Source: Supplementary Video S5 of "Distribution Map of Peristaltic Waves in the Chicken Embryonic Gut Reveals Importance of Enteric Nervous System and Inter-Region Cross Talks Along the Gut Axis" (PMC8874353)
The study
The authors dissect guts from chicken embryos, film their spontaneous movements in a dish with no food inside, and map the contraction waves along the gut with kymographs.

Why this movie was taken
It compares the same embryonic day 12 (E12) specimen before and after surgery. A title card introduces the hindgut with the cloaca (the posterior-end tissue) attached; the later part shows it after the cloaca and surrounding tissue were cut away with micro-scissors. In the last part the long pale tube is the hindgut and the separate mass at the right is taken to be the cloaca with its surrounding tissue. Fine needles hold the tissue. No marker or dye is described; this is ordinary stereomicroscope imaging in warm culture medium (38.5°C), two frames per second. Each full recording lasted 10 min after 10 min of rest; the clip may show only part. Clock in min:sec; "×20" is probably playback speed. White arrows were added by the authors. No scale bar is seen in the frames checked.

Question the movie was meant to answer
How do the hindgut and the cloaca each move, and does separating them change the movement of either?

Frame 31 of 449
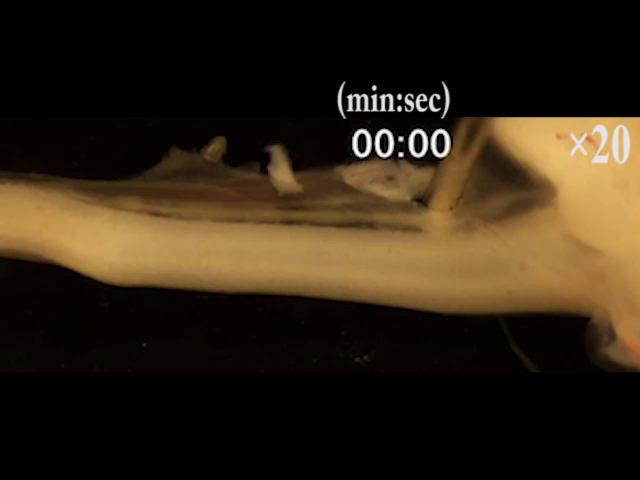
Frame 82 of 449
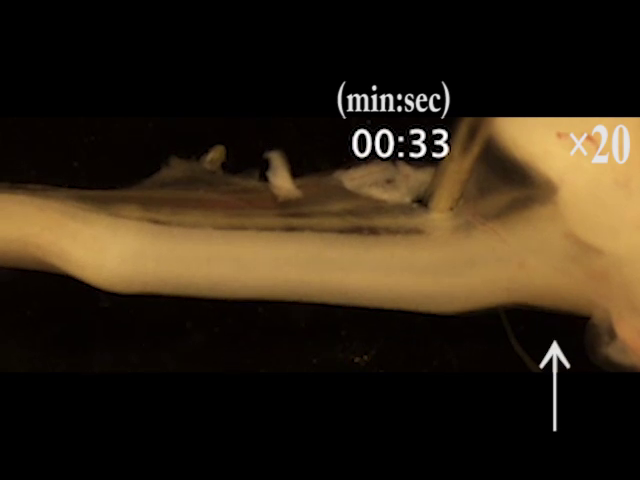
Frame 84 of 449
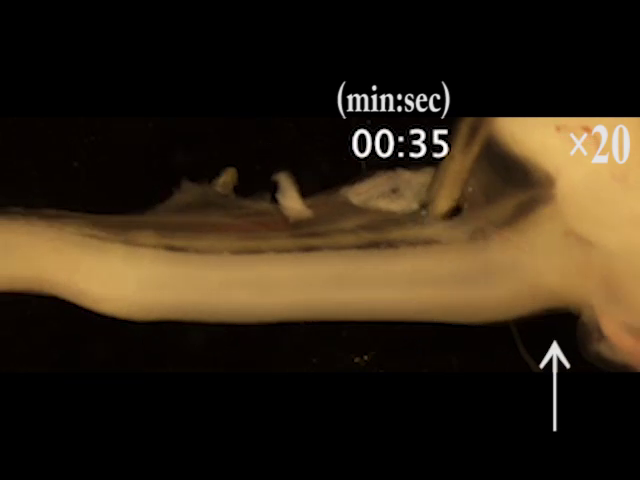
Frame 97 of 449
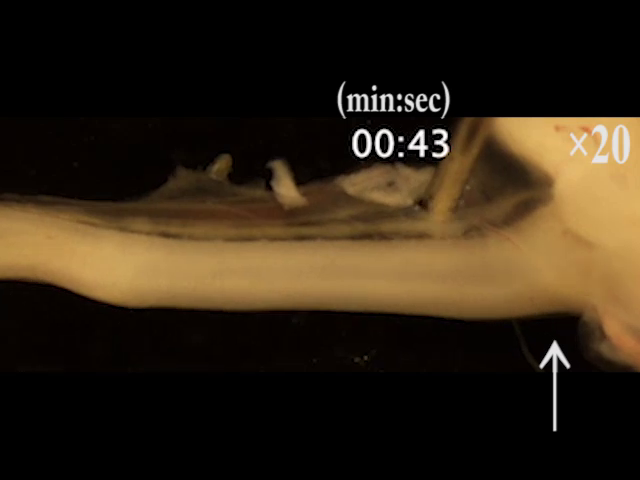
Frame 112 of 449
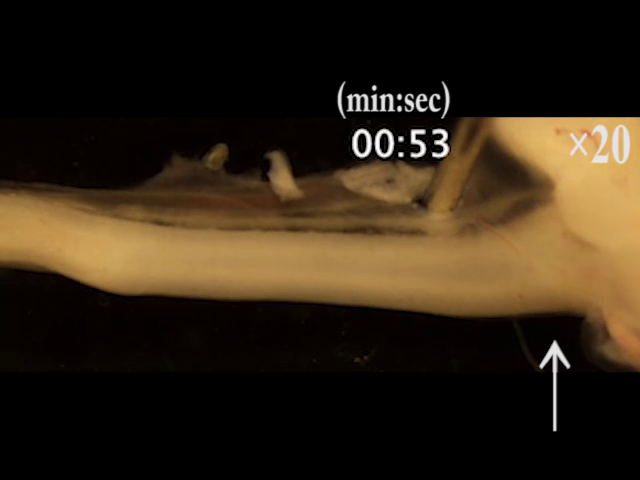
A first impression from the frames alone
The dark distal patch fades as the ring passes and returns while the posterior end pulls, which may mean lumen fluid moves out and back. Seen: a darker patch in the distal hindgut is clear ahead of the ring (frames 65, 167-168) and fades once the ring reaches the needle and neck (frames 77-82, 180-184). It is visible again soon after, during or just after the pull (faint in 84, clearer in 90-97; faint in 185, clearer in 186-193). Inference: if the patch is lumen fluid, the ring could push fluid into the cloaca and cloacal contraction could return some of it. Stretch from arriving fluid would then be a candidate trigger for the pull. Known: adult birds carry cloacal urine back into the colon by reverse peristalsis, so a backward exchange has a physiological parallel, but nothing here shows it at E12. The simpler explanation is that the wall thins again as circular muscle relaxes, or that crowding changes its optical thickness.

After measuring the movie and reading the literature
Dark gut patch mainly tracks muscle squeeze
In one embryonic chick hindgut, a dark patch near the end fades as each of two contraction rings passes and darkens again as the cloaca pulls, but it also fades and recovers in two of two waves after the cloaca is cut away, so it mostly follows squeezing of the gut wall and does not show fluid flowing back.

Said first: no lumen marker exists in this movie, so fluid movement cannot be tested directly, and everything rests on one E12 embryo with two pulls.

The first reader saw something real. In 2 of 2 waves the dark core near the end of the hindgut brightens by about 9-11 grey levels as the ring arrives (noise 0.3) and darkens with the cloacal pull within two to four frames. The fade precedes the pull; the return starts with it, so the return cannot trigger it.

The reflux reading is not supported. The bright band travels with the ring along the tube. At the patch, brightness follows how far the lower edge is indented (r -0.91 and -0.93). The clip also holds its own control: with the cloaca cut off, the patch still brightens and recovers in 2 of 2 waves. Returned cloacal fluid is therefore not needed. In 2 of 2 pulls the mid-tube darkens slightly before the distal end, the opposite of a front entering from the cloaca, though the ring still closing distally could hide one.

Several results go against a simple squeeze account. Recovery is faster with the cloaca: in the best four frames 54-124% of the amplitude is lost at x=430-480, against 38-53% after cutting. Upstream the tube does not widen at the pull, but the patch itself bulges 3-4 px past its resting shape. Refilling would do that; so would crowding or bending as the tube slides 24-31 px toward the cloaca. Mid-tube goes 2-4 levels below later rest. After cutting, the proximal tube shows the reverse width-brightness relation (r +0.58 to +0.64). In the E8 movie the ring is dark, and a pull darkens one proximal site by 2-3 levels but others little. Brightness is thus a poor gauge of lumen fluid.

Chevalier and colleagues described these competing optical effects and the slow recovery behind the ring. The source paper plots the intensity changes in Figure 7 and Supplementary Figure S5 and attributes the horizontal lines to stretching by the cloaca; its ink test is jejunal. A follow-up shows waves trigger the cloaca. Reflux is shown with tracer in growing broilers.

Conclusion: observation confirmed; wall squeeze and relaxation plus pull mechanics is the likelier cause (about 80%, inferred). Backflow stays possible at about 15%. Whether forward fluid arrival triggers the pull is untested.

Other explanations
1. Fluid leaves to the cloaca and its contraction returns some. FOR: fast darkening at the pull, a local bulge past rest at x=480-500, and slight darkening ahead of the ring (1-2 levels). AGAINST: return occurs without a cloaca (2 of 2); mid-tube darkens about 0.5-1 frame before the distal end in 2 of 2 pulls, opposite to a front entering from the cloaca (the ring still closing distally could mask one); no widening at x=300-400. About 15%; not excluded.
2. Fluid arrival or stretch triggers the pull. FOR: the ring reaches the neck just before the pull; wave arrival is known to trigger it (PMC10245550). AGAINST: the returning darkness starts with the pull and cannot cause it. Forward arrival as trigger: untested.
3. Axial stretch upstream, crowding at the distal end, tilt or uneven light. FOR: the tube slides 24-31 px and drops; shift rises by about 7 px from x=200 to 440; the distal bulge fits crowding. AGAINST: after-cut recovery needs no pull; tracking is unreliable beyond x=490. Likely contributor to the fast step, about 50%.
4. Global light or camera change: under 3%.

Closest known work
Nearest: PMC5319669 (opened), chick E5-E9. Same: constriction alters pixel intensity, with sign depending on which optical effect wins; shape recovers slowly behind the ring. Differs: younger, and no cloacal pull in the passages read.
PMC10245550 (opened), chick E12: artificial hindgut waves trigger cloacal contraction; the only effect back on the hindgut is the pull. Differs: no lumen-fluid test in the passages read.
PMC8874353 (source, opened).
PMC8866718 (opened): cloacal reflux in growing broilers, with tracer. Differs: fed hatched birds.
PMC6826228: could not be opened.
Left as new: only the speed-up of brightness recovery at the pull, 2 of 2 pulls in one embryo, cause unknown.

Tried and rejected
First tracking was weak and capped at 30 px; redone in a check, good to about x=440, poor past 490. Width at x=200 before cutting and x=460-500 is unreliable because the mesentery or needle is mis-caught, so the before-cut r at x=150-250 is not used; at the patch, lower-edge indentation replaced width. Indentation could also include bending. After-cut x=500 runs into the moving cut end. After-cut recovery at x=350-400 is slow to 80% (27-33 frames). E8: mixed correlation signs (-0.26 to 0.85); at the pull x=120 darkens 2-3 levels, x=170 rises about 1, others change by about 1 or less or hold the ring. Background ROI in a check was invaded by gut and discarded. My earlier statements "2-4 times faster" and "no widening" were too broad and are narrowed.

